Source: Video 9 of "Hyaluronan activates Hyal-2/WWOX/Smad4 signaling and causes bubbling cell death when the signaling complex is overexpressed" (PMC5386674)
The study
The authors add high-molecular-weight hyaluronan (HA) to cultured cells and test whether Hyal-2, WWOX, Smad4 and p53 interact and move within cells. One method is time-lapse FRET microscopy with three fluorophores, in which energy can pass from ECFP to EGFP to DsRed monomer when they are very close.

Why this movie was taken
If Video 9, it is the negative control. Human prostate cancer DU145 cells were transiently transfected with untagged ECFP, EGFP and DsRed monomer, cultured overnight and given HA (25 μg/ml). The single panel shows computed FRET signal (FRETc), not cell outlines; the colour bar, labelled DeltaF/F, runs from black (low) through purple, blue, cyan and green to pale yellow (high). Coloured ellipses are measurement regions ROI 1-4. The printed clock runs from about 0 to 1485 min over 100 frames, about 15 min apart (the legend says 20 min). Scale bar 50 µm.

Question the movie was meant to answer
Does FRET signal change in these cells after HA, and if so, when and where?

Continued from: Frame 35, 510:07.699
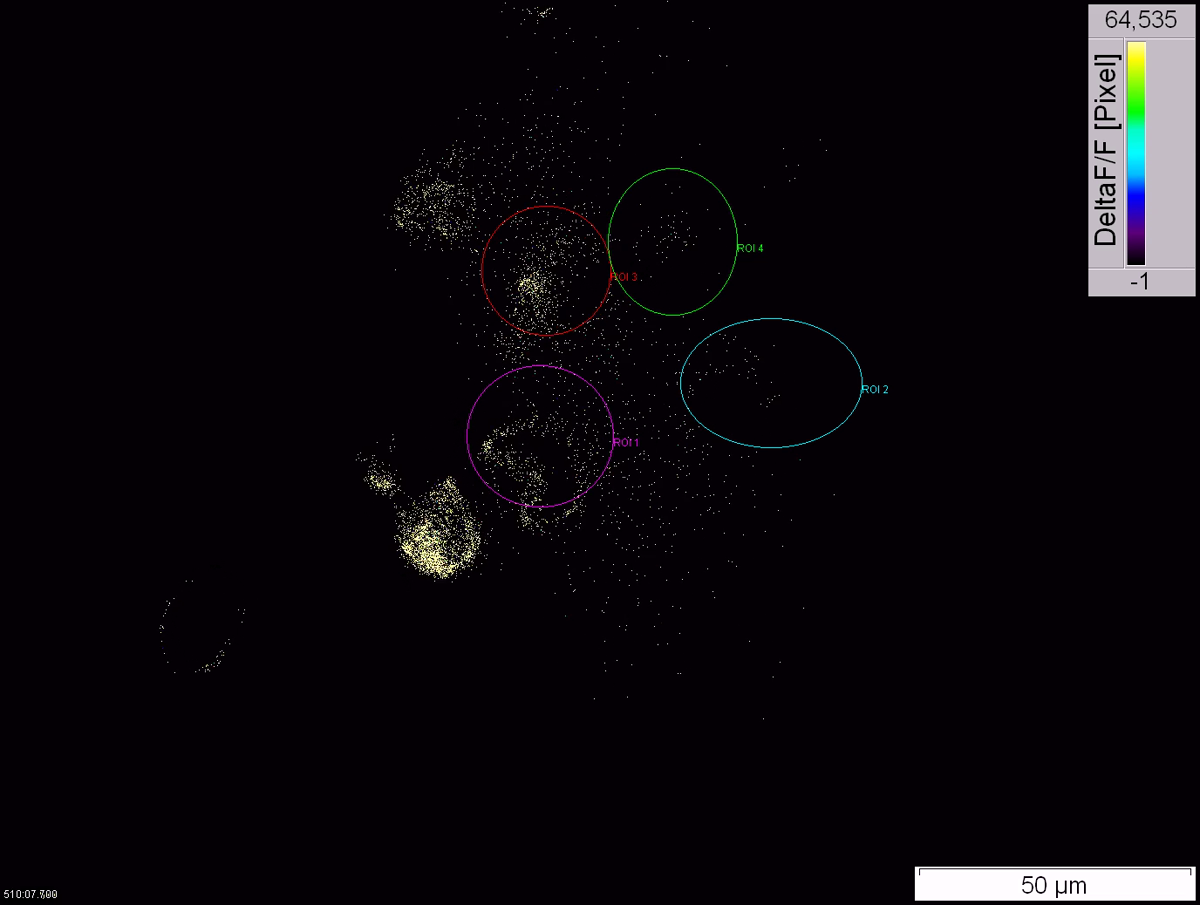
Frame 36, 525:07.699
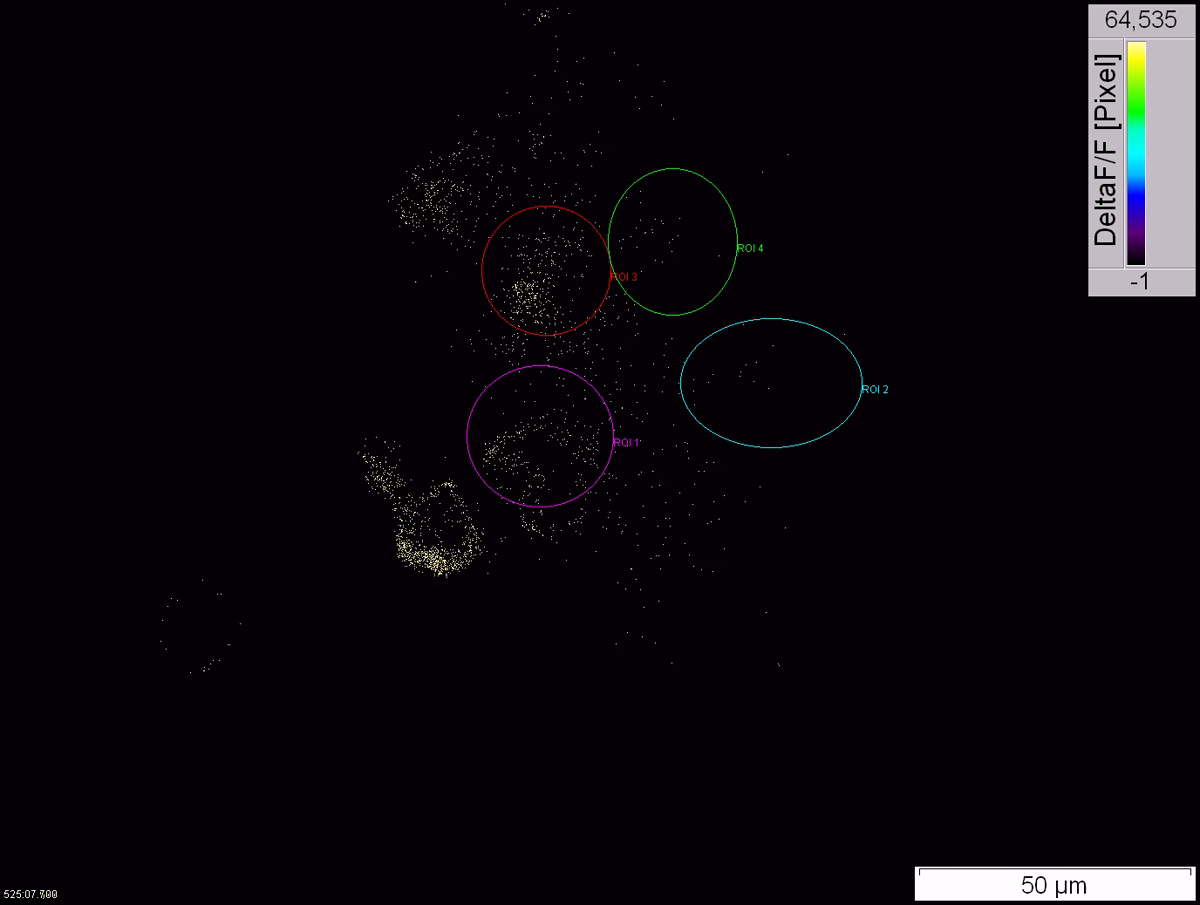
The pear-shaped cell rearranges its contents, while the group still shows no shared FRETc rise. The sparse area, which had lain toward ROI 1, spreads into the once-dense middle and becomes a hollow about 8 µm wide, leaving a thin rim and a dense crescent along the base. FRETc also thins in every region, the patch beside ROI 3 and the ring, so part of this is probably another focus or illumination dip. A dip alone would not spare the base so well. The cell centre may have thinned, or a vacuole or displaced nucleus may fill it. The size would suit a nucleus, but free fluorophores should enter one.

The small focus loosens into a strip about 11 µm long whose scatter now meets the cell's shoulder. A protrusion of this cell therefore looks likelier than the shed vesicle I also suggested, though a touching neighbour remains possible. In ROI 1, the band thins between its hollow and the far edge, too slightly to separate from the general dip.

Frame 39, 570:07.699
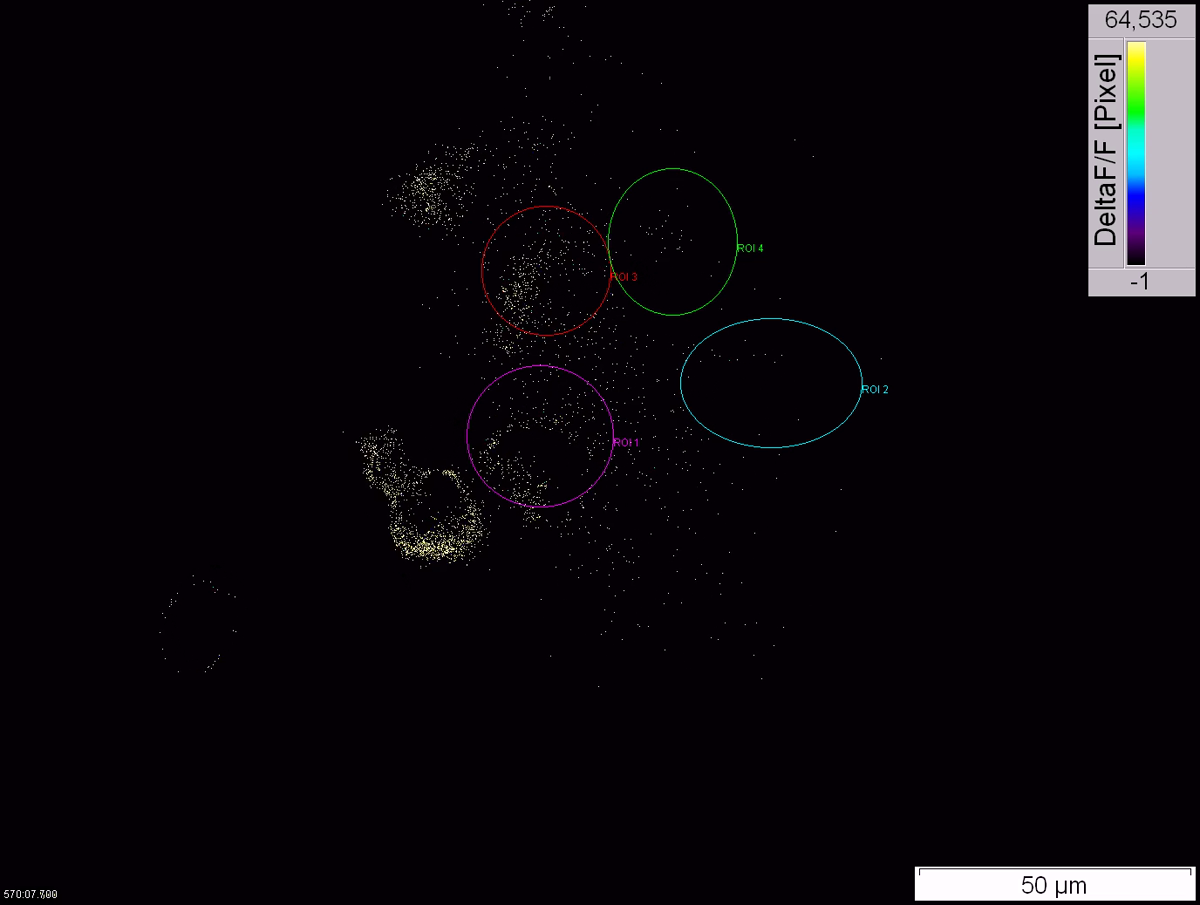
The pear-shaped cell reorganises and shifts its contents, while the group still gives no shared FRETc response. Its hollow partly refills at 540 min as FRETc recovers across the cells, then clears again by 570 min while the rim and basal crescent stay dense. A signal dip alone therefore cannot explain it.

The base and rim move about 2 µm toward the strip's side while the ring barely moves, and the hollow shifts slightly farther. A fixed patch that was bright at the start is thus less likely; a vacuole, thinned region or displaced nucleus remains possible. Meanwhile the strip broadens, mainly after 540 min, and its FRETc now runs continuously into the cell's shoulder. This supports a protrusion receiving cytoplasm, though a touching neighbour is not excluded.

In ROI 3, the compact patch stretches into a band reaching toward ROI 1, and ROI 1's arc curls farther around its hollow, probably through cell reshaping. ROI 2 and ROI 4 remain sparse.

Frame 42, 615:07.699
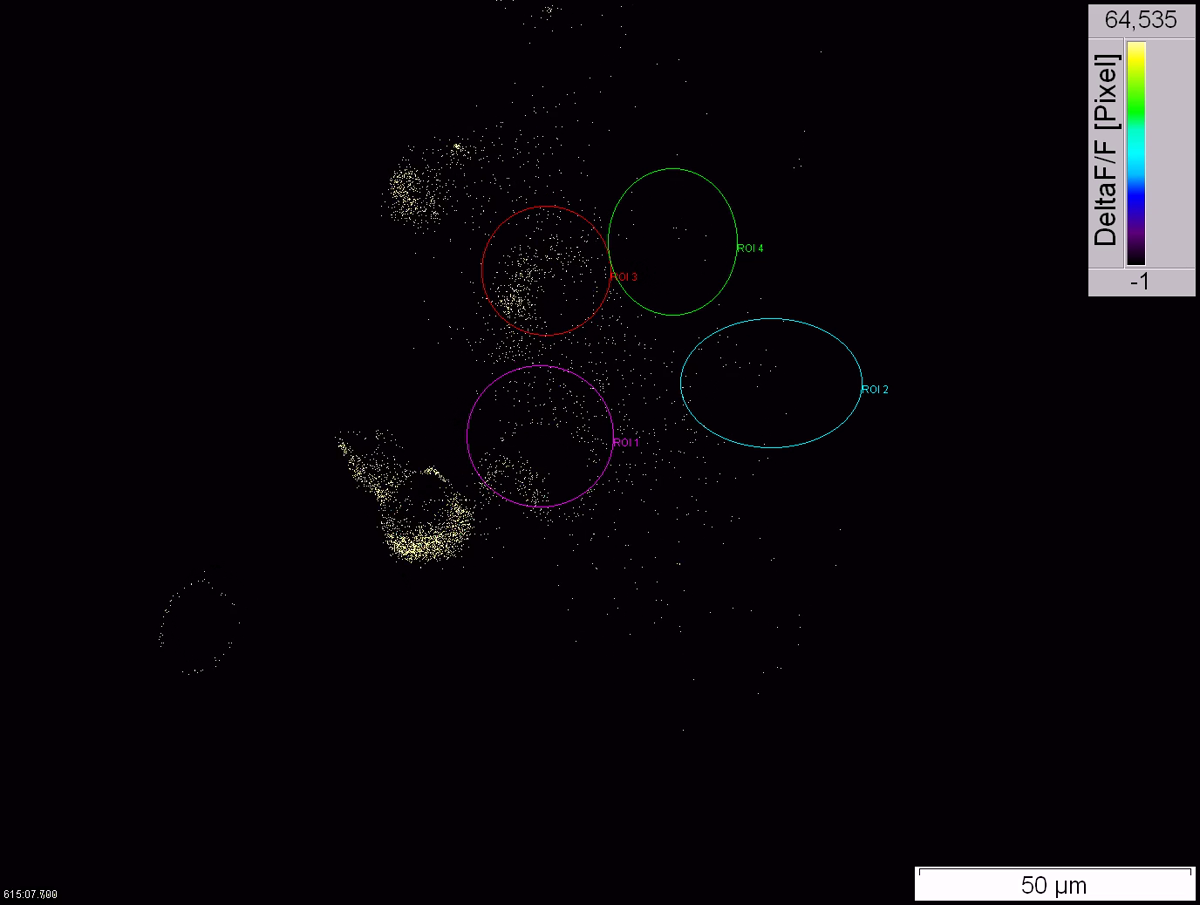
The pear-shaped cell keeps reshaping and shifting its contents, while the group still shows no shared FRETc response: ROI 2 and ROI 4 stay sparse and ROI 3 keeps its band. The strip becomes a pointed wedge, starting by 585 min. Its tip advances about 4 µm away from ROI 1, and FRETc concentrates along its outer edge. The cell's base, rim and hollow follow by about 2 µm. This coordinated movement strengthens the protrusion reading and suggests the cell is pulling itself that way, though adhesion and actin are not visible. Because the hollow travels with the cell, it is probably a vacuole, thinned region or displaced nucleus.

The patch beside ROI 3 condenses on its outer side as its centre shifts about 3 µm in the same direction. The ring, now more complete, barely moves, so stage drift cannot explain this; the two cells may be spreading outward from the group. In ROI 1 the arc loosens, leaving a loose patch near the pear-shaped cell, probably local reshaping.

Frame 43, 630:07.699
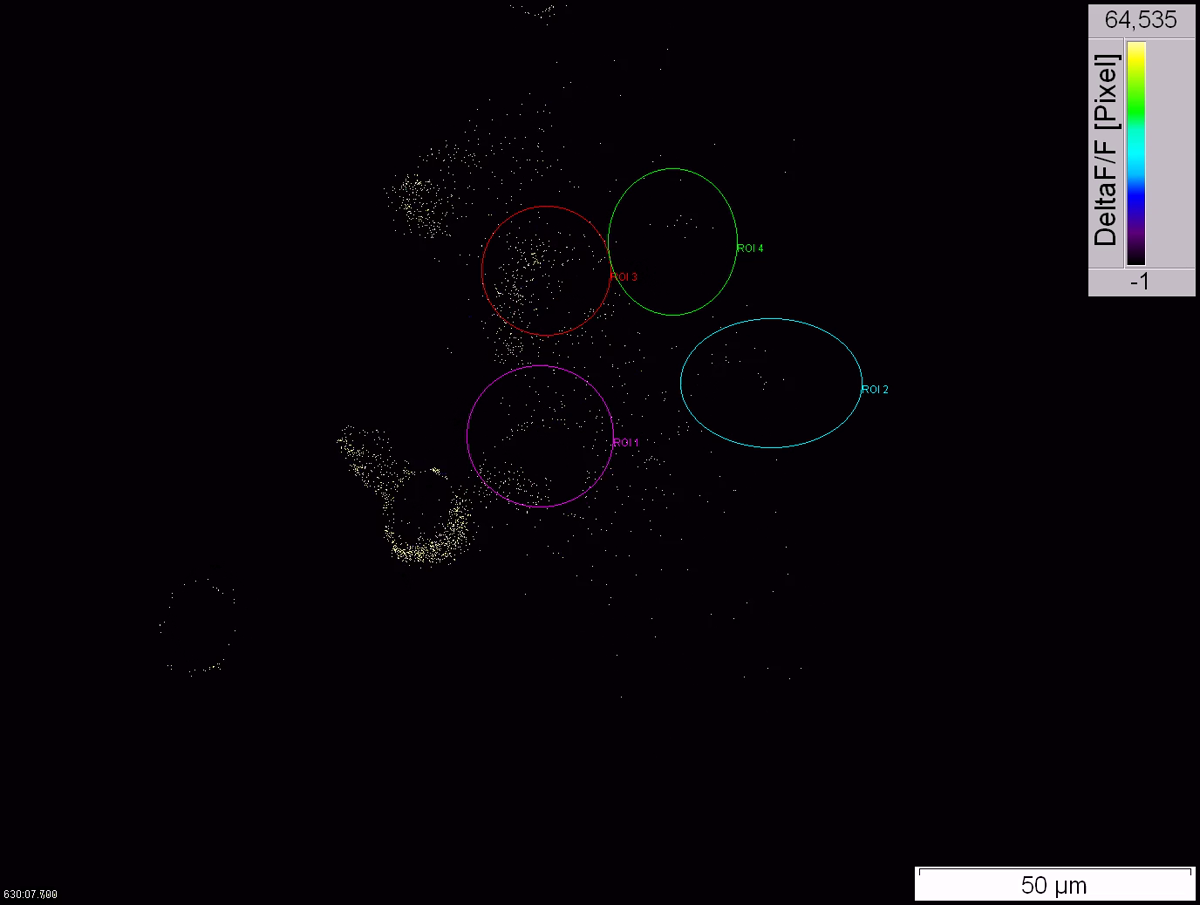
The cells still show no shared FRETc response. FRETc falls together in ROI 1, ROI 3, the patch beside ROI 3, the pear-shaped cell and the ring, which again suggests a focus or illumination dip rather than contacts breaking.

Within that dip, the pear-shaped cell's hollow clears and reaches about 2-3 µm farther into the base. The basal crescent narrows while its outer edge stays put, so the cell has probably not shrunk. A vacuole may be enlarging, the centre thinning or a nucleus shifting, but the dip will exaggerate any of these, so one step is weak evidence.

The protrusion keeps its length but loses the concentrated outer edge, and its scatter becomes more even and its tip blunter, as if cytoplasm were spreading through it. Neither tip nor base clearly advances, so the outward movement I inferred has paused. The patch beside ROI 3 likewise loses its dense outer side without moving farther out, giving no new support for spreading there.

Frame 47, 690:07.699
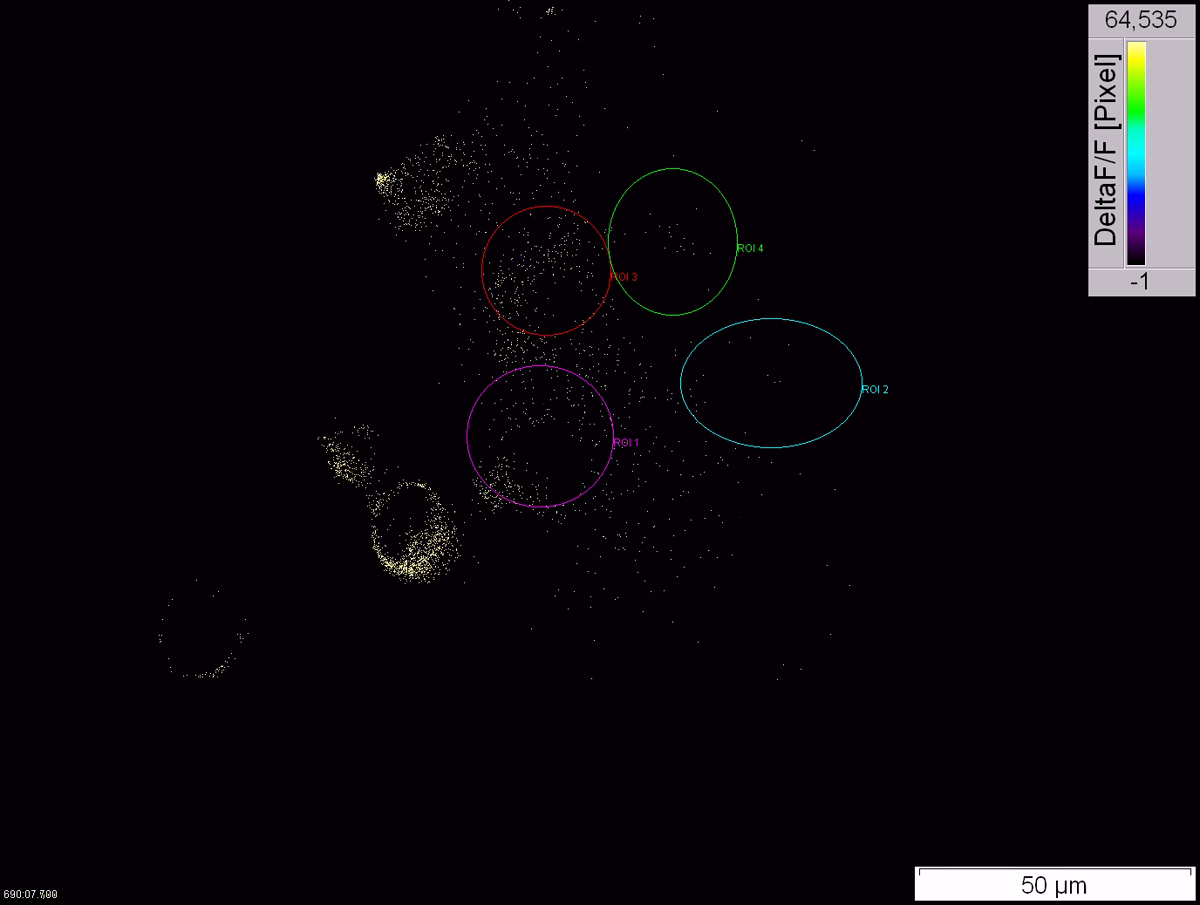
The pear-shaped cell body rounds up and stretches its neck over this hour, while the group still shows no shared FRETc response: ROI 2 and ROI 4 stay sparse. Body and protrusion tip both shift about 2-3 µm away from ROI 1, so the body still follows the tip, but the body also moves about 3 µm in the direction of its base. By 690 min the neck between them is almost empty. Cytoplasm has probably drained from a thinning neck, but two touching cells separating is again plausible. Movement toward the base does not fit a cell simply pulled along by its protrusion; the body may be adhering or contracting there too.

The hollow now has a nearly complete rim, and the crescent thickens into it from the base and the ROI 1 side, most clearly by 690 min. This argues against the steadily enlarging vacuole I suggested; cytoplasm shifting around a displaced compartment fits better.

The cell beside ROI 3 develops a focus about 3 µm wide at its outer corner, seen at 660 min, weaker at 675 and strong at 690, as that edge advances about 2 µm. It may be a thick or ruffling edge, or a bleb.

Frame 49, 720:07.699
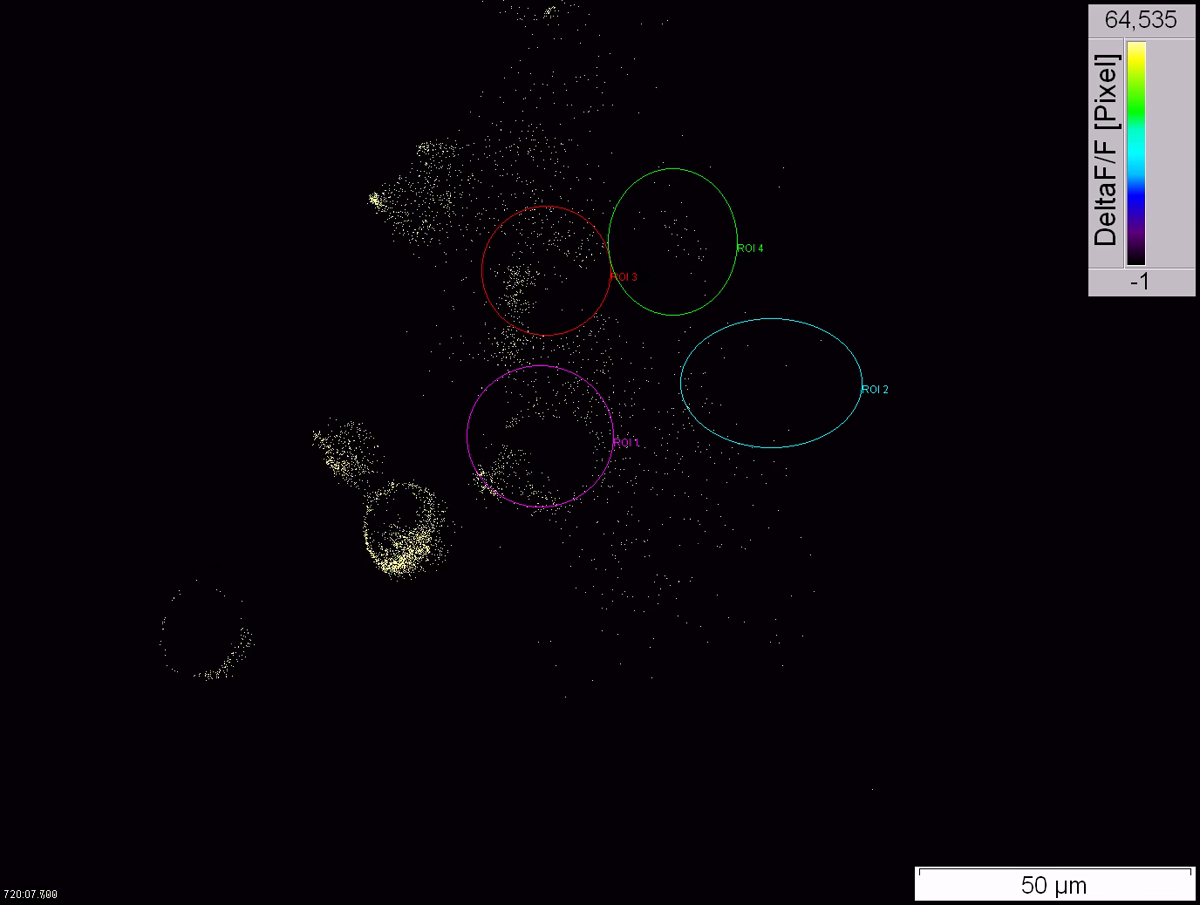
The pear-shaped cell body becomes nearly round as FRETc rises across the whole group. All four regions gain, by about a third to four-fifths, although ROI 2 and ROI 4 still hold few dots. The cell-free-looking haze gains by more than half as well, so this is probably another focus, illumination or background swing, not an HA response.

Within that swing, the rim is now almost closed on the neck side, and the crescent pushes farther into the hollow, again as if cytoplasm were shifting around a displaced compartment. The neighbouring wedge refills on its inner side, yet the neck does not refill as a bridge. That tips me toward two touching cells rather than one body and its protrusion. Both move about 1.5-2 µm away from ROI 1 while the ring barely moves, so the separation at 690 min has not continued; they probably still adhere.

The cell beside ROI 3 keeps its bright focus, which moves about 3-4 µm along the outer edge toward the ROI 1 side. Blebs usually last only minutes, so a persistent thick or ruffling edge fits better. FRETc also gathers into a patch within ROI 3 and a small focus at ROI 1's edge, partly through the general rise.

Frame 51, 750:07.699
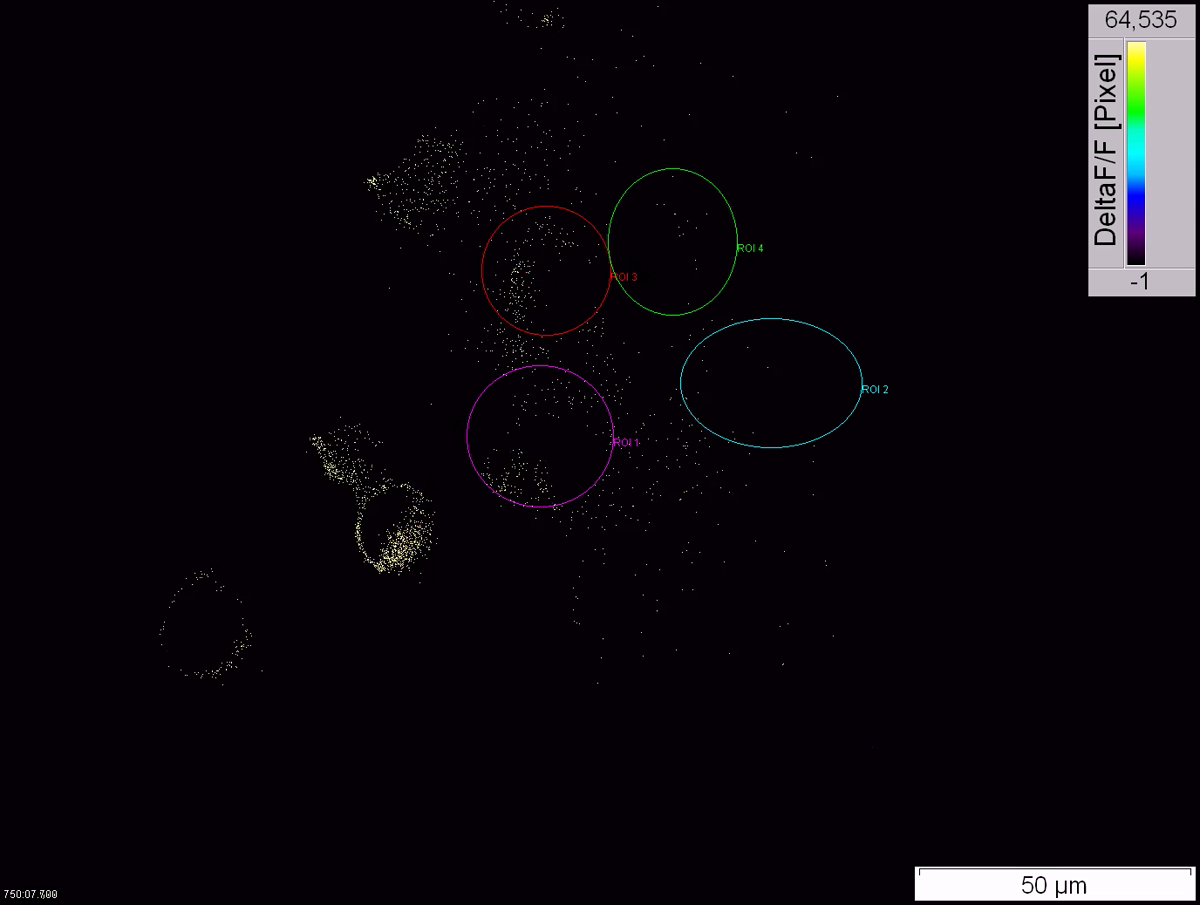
The round cell regains a bridge of FRETc to the neighbouring wedge, while the group still shows no shared FRETc response: ROI 2 and ROI 4 stay sparse and scatter falls across most cells, probably another dip. The neck is still mostly empty at 735 min but holds a continuous strip by 750, as the body shifts about 1-1.5 µm away from ROI 1 and the wedge thins on its inner side. A dip would not fill a gap, so my preference for two touching cells weakens; cytoplasm returning through a thinned neck is plausible again, though neighbours pressing together could look the same.

Inside the body, the hollow clears and lengthens toward the base's outer side, while dense contents bank up toward ROI 1, again suggesting a displaced compartment.

Beside ROI 3, the focus draws in about 2 µm by 735 min, then reappears farther out and away from ROI 1, weaker. This back-and-forth fits a ruffling edge better than steady spreading. The small focus at ROI 1's edge disperses.

